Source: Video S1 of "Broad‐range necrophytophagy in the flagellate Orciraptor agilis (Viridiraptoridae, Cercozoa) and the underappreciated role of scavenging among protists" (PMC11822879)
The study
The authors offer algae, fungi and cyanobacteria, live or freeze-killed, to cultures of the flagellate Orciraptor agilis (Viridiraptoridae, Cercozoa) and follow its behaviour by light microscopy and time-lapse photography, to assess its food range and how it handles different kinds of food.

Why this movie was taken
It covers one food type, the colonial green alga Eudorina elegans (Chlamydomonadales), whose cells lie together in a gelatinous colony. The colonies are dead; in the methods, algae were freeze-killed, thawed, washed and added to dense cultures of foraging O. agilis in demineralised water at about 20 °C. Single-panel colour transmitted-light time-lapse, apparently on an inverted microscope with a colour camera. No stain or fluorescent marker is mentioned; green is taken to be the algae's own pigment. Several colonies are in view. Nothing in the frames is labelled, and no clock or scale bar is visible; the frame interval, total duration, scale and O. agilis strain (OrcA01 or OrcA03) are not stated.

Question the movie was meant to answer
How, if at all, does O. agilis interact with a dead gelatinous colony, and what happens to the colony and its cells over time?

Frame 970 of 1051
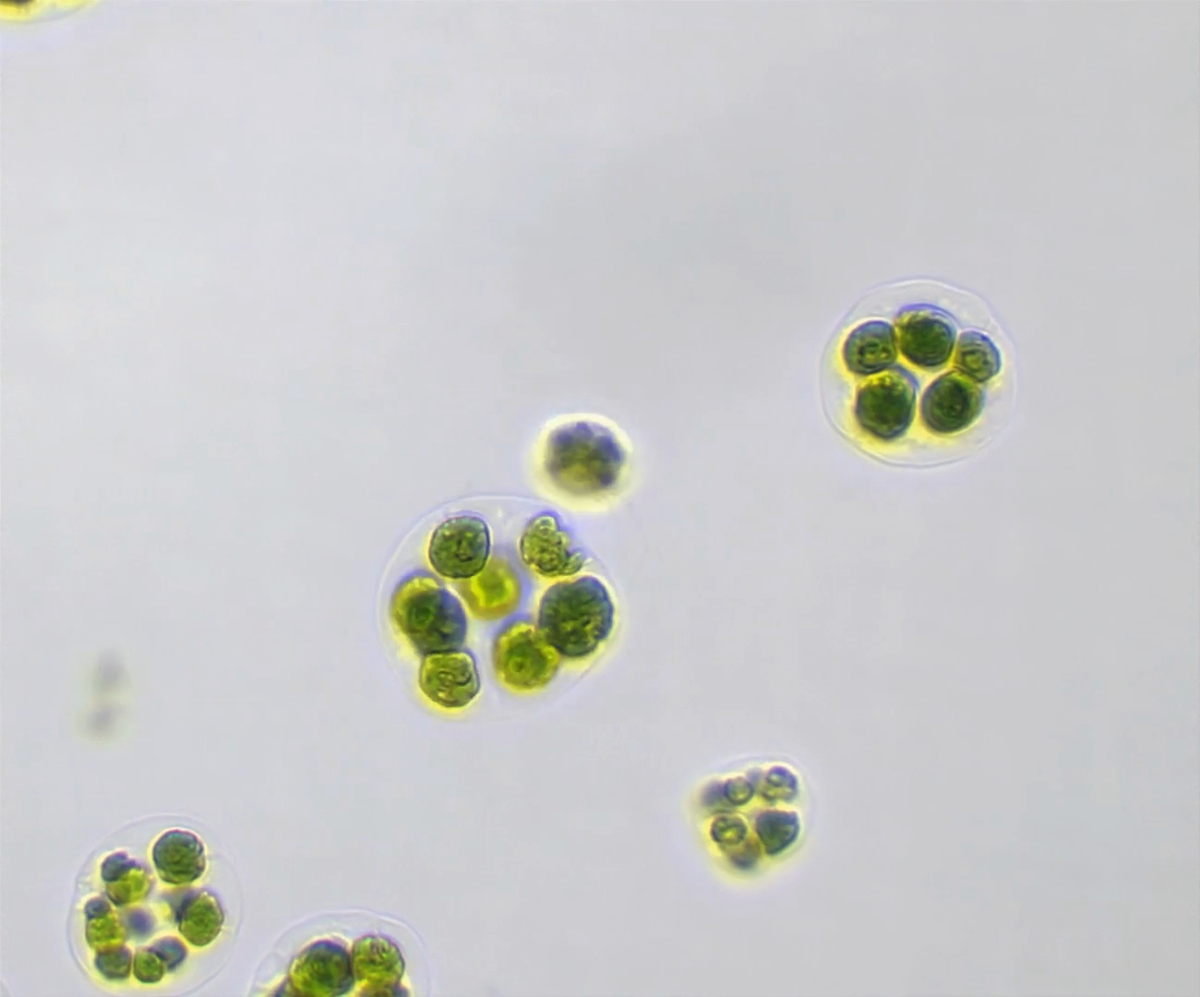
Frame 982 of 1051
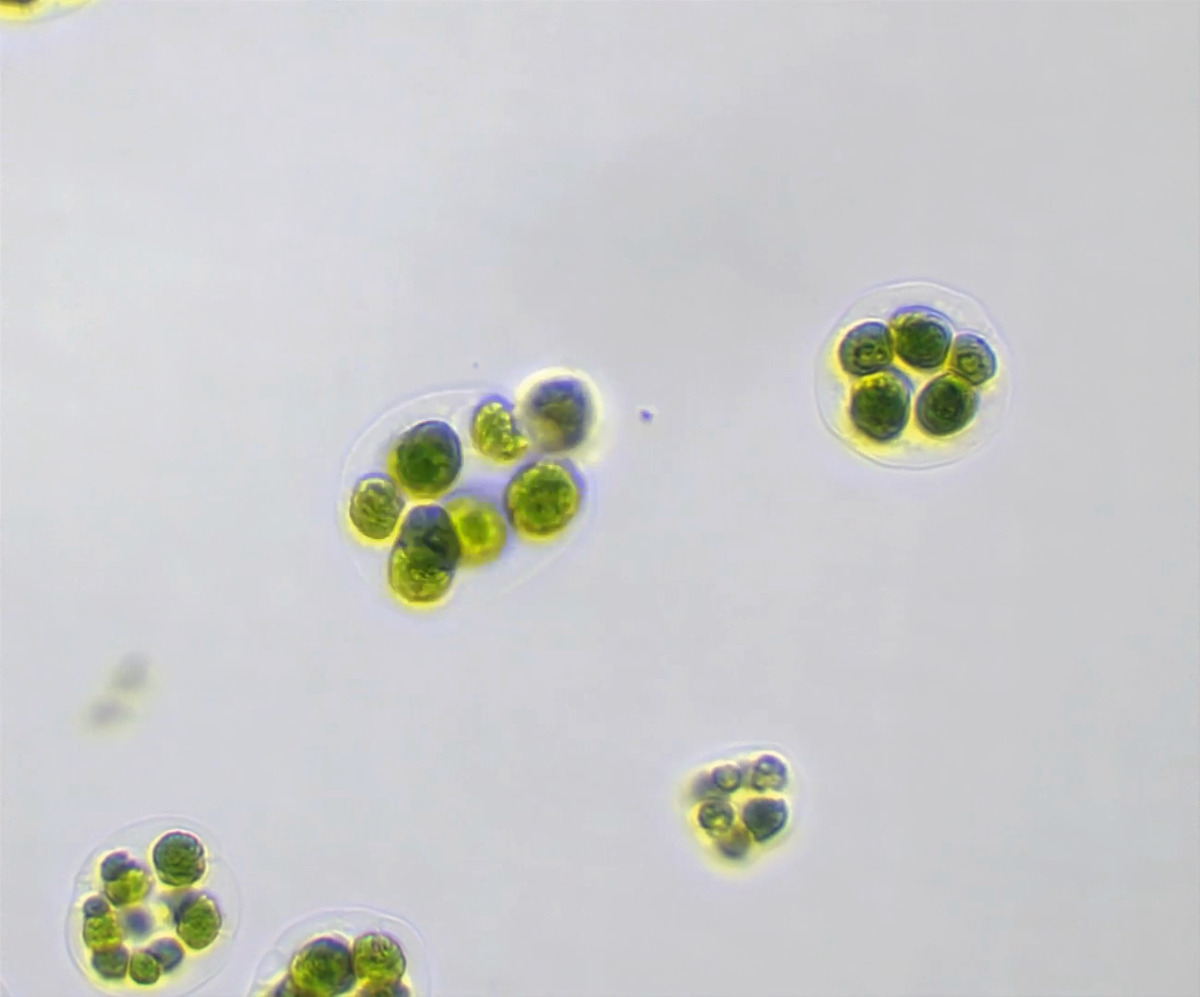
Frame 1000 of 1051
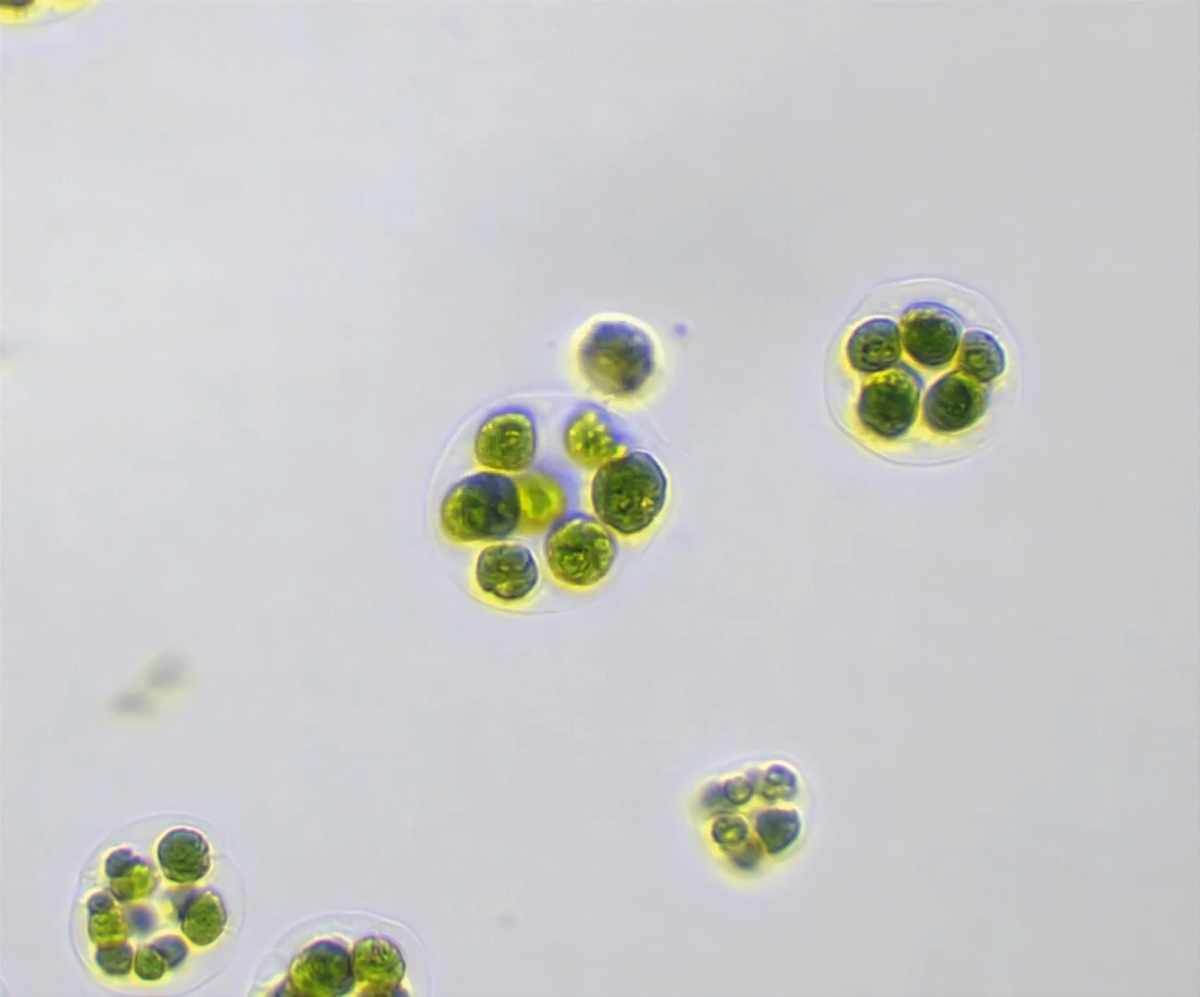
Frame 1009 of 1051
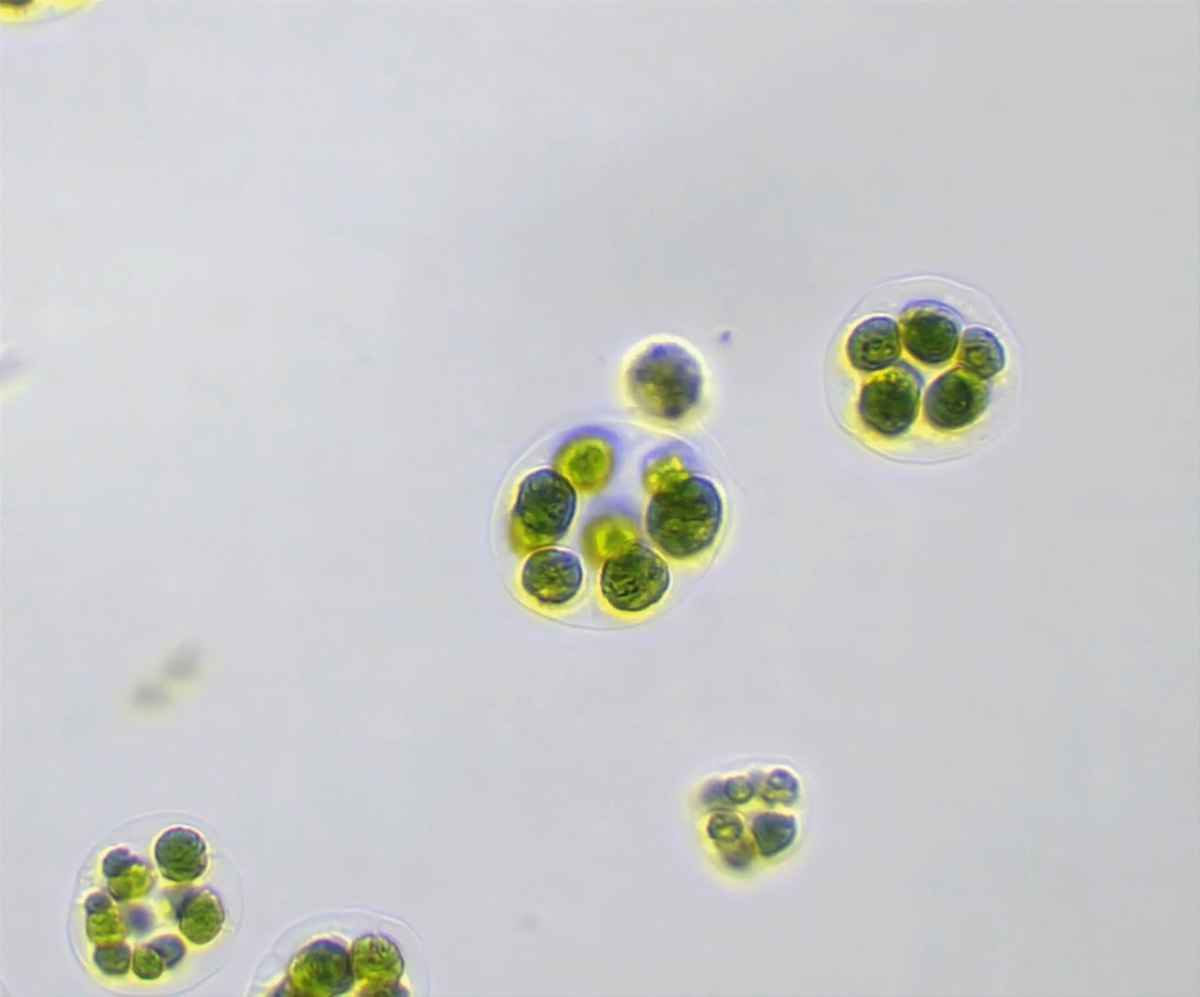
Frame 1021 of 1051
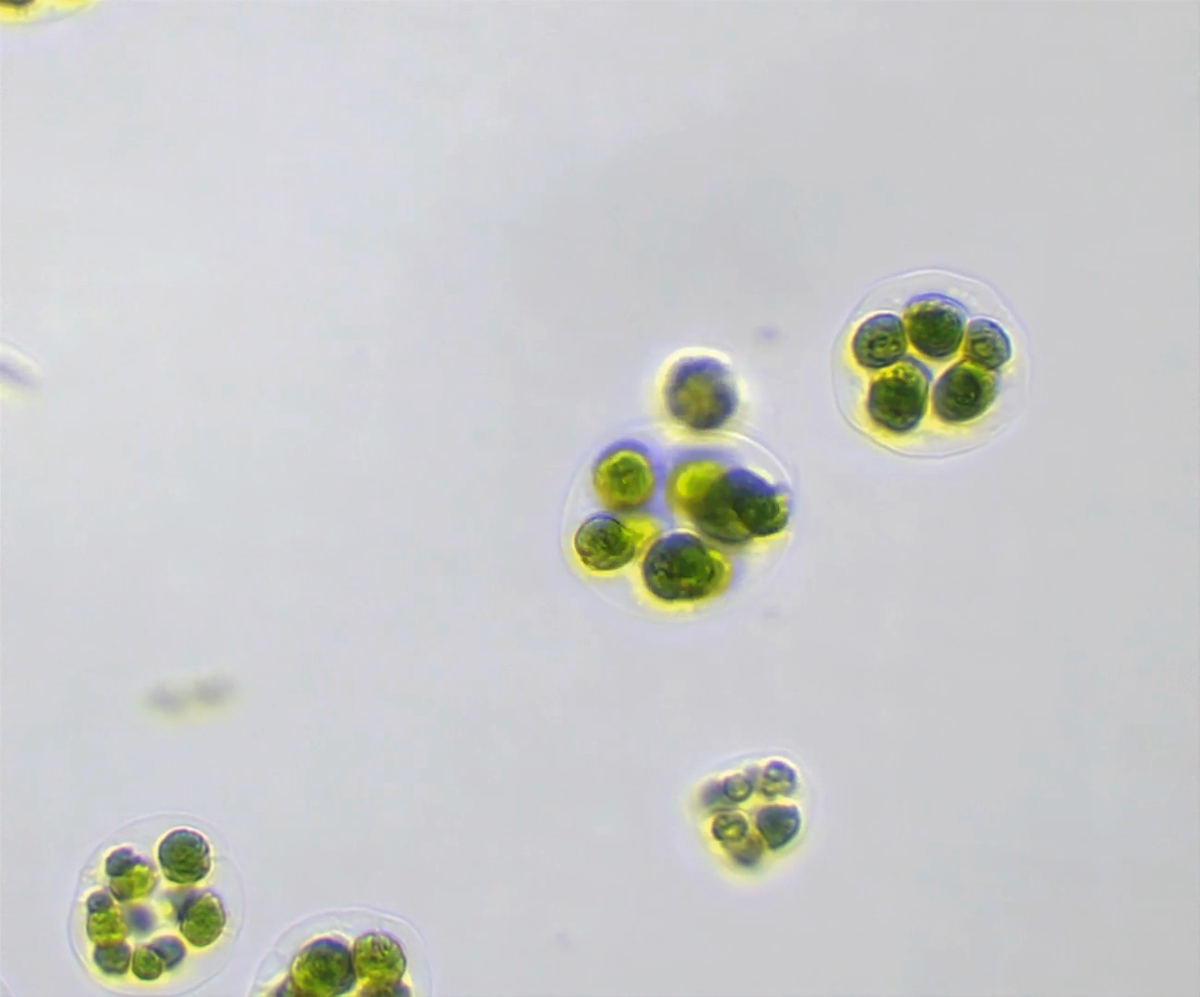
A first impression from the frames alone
The fed flagellate and the colony swing and travel together after feeding. Seen: after more than 800 nearly still frames, the colony rolls and moves by more than its own diameter as soon as the flagellate has left the breach. The two stay side by side, and a thin strand lies along the matrix. Established: gliding cercozoans glide on a flagellum in contact with a surface. Inference: the flagellate may be gliding on, or towing, a body far larger than itself, which would spread partly eaten colonies. Stirred water contributes at times.

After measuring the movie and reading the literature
Fed flagellate may drag its food colony
In two of two movies, a dead algal food mass much larger than the flagellate swings and shifts beside it around the end of a meal, and in one of the two a thin strand reaches from the leaving flagellate to the end of the food that keeps moving; drift is not excluded in the other.

Orciraptor agilis glides when free and sits still while it feeds. Does it move the dead colony it has fed on? The decisive tests, flow beads and matched colonies with and without flagellates, cannot be run on these files, so cause is inferred from two food masses.

The observation is real in the one colony of Video S1. From frame 121 to 949 it shifts 1 px net. At about 951-957 the fed flagellate withdraws. From 963 the colony swings and rolls, 988 px of path and 256 px net against a diameter of about 221 px; a neighbour moves 33 px net and a small cluster 7 px. The pair stay at contact distance, 151 +/- 10 px between centres.

The cause in S1 is open. Timing and the flagellate's return to the defocused look of free flagellates fit gliding. But no strand is resolved, neither partner leads, and the contact slides round the colony. Drift also exists: the same colony moved about 360 px in frames 1-81 while its neighbours moved less, debris creeps the same way at 1.2 px per frame, neighbour steps correlate weakly, and a nearby dot may be a flow tracer.

S2 (1 of 1 other movies) is stronger. A palmella and its flagellate travel together at frames 473-503 while a particle moves little. As the flagellate leaves, a thin line joins it to the palmella for a few frames, and the near end moves 126 px towards it while the tail moves 16 px. Against this, the particle also creeps leftwards then, and earlier a second palmella without a recognisable flagellate glided by at 5.3 px per frame while the first stood still. That motion was smooth and straight, not in bursts. Attachment alone does not move food: both masses stay put for hundreds of frames.

I conclude that hauling through a sticky contact or strand is likely in at least one of two movies (about 65%) and even odds as main cause in S1; local drift is the main rival (about 30%). The nature of the strand, gliding on the matrix, and dispersal are untested.

The source paper's text, Figures 1 and 4 and Data S1 do not report it; Figure 4A stops just before the movement. The nearest paper opened, PMC9721047, describes gliding and attachment, not moved food. Flagella moving cells or beads is known from abstracts, hence a new case of a known kind.

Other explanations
(1) Local drift or current as main cause in S1, about 30%. For: points a-e. Against: abrupt reversals, steps about ten times the colony's neighbours' motion, and the dot near the flagellate does not follow the colony at 979-983 (dot-colony correlation 0.25; dot-flagellate 0.49). The dot stays 52-92 px from the flagellate to 1021 and reaches 149 px by 1051; tethered grain or flow tracer cannot be told apart.
(2) The colony rolls or settles by itself once the anchored flagellate lets go, carrying it along, about 10%. For: zero lag; the colony moves more than the flagellate in the biggest swing. Against: repeated reversals; S2 pull towards the flagellate.
(3) Flagellar beating stirs the colony without a link, about 10%, or adds to hauling. For: contact distance is kept while the contact site slides. Against: S2 strand and one-ended pull.
(4) Stage, focus or splice artefact: rejected for 963-1051, as other bodies keep position. The S2 jump in frames 1-13, with a blurred frame 5, may be a stage shift and is not used.

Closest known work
Nearest paper opened: PMC9721047 (keyword passages). Same species; gliding when free, lysopodium attachment, detachment after hours without feeding when the enzyme is blocked. Left as new: movement of the food mass with the flagellate and a strand between them.
PMC11822879 (source, opened): same movies and feeding; no movement of food reported.
PMC3679542 (abstract only): Chlamydomonas flagellar surface motors pull the cell over a surface; other organism, no food.
PMC10004597 (abstract only): beads driven by isolated flagella; artificial load.
Dinoflagellates towing prey on a filament: from memory, not retrieved.

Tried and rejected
Lead-lag: uninformative. Dot as flow tracer: ambiguous. Fixed attachment at the breach: rejected for the second half. Whole-mask S2 centroid after 504 suggested that everything drifts; parts tracked separately show one end moving. Strand contrast measurement: script failed with an index error, so the strand rests on contrast-stretched images. Control on unattached bodies in S2: found a steady 5.3 px/frame drift, so the probability was lowered. First tracking run gave no output.

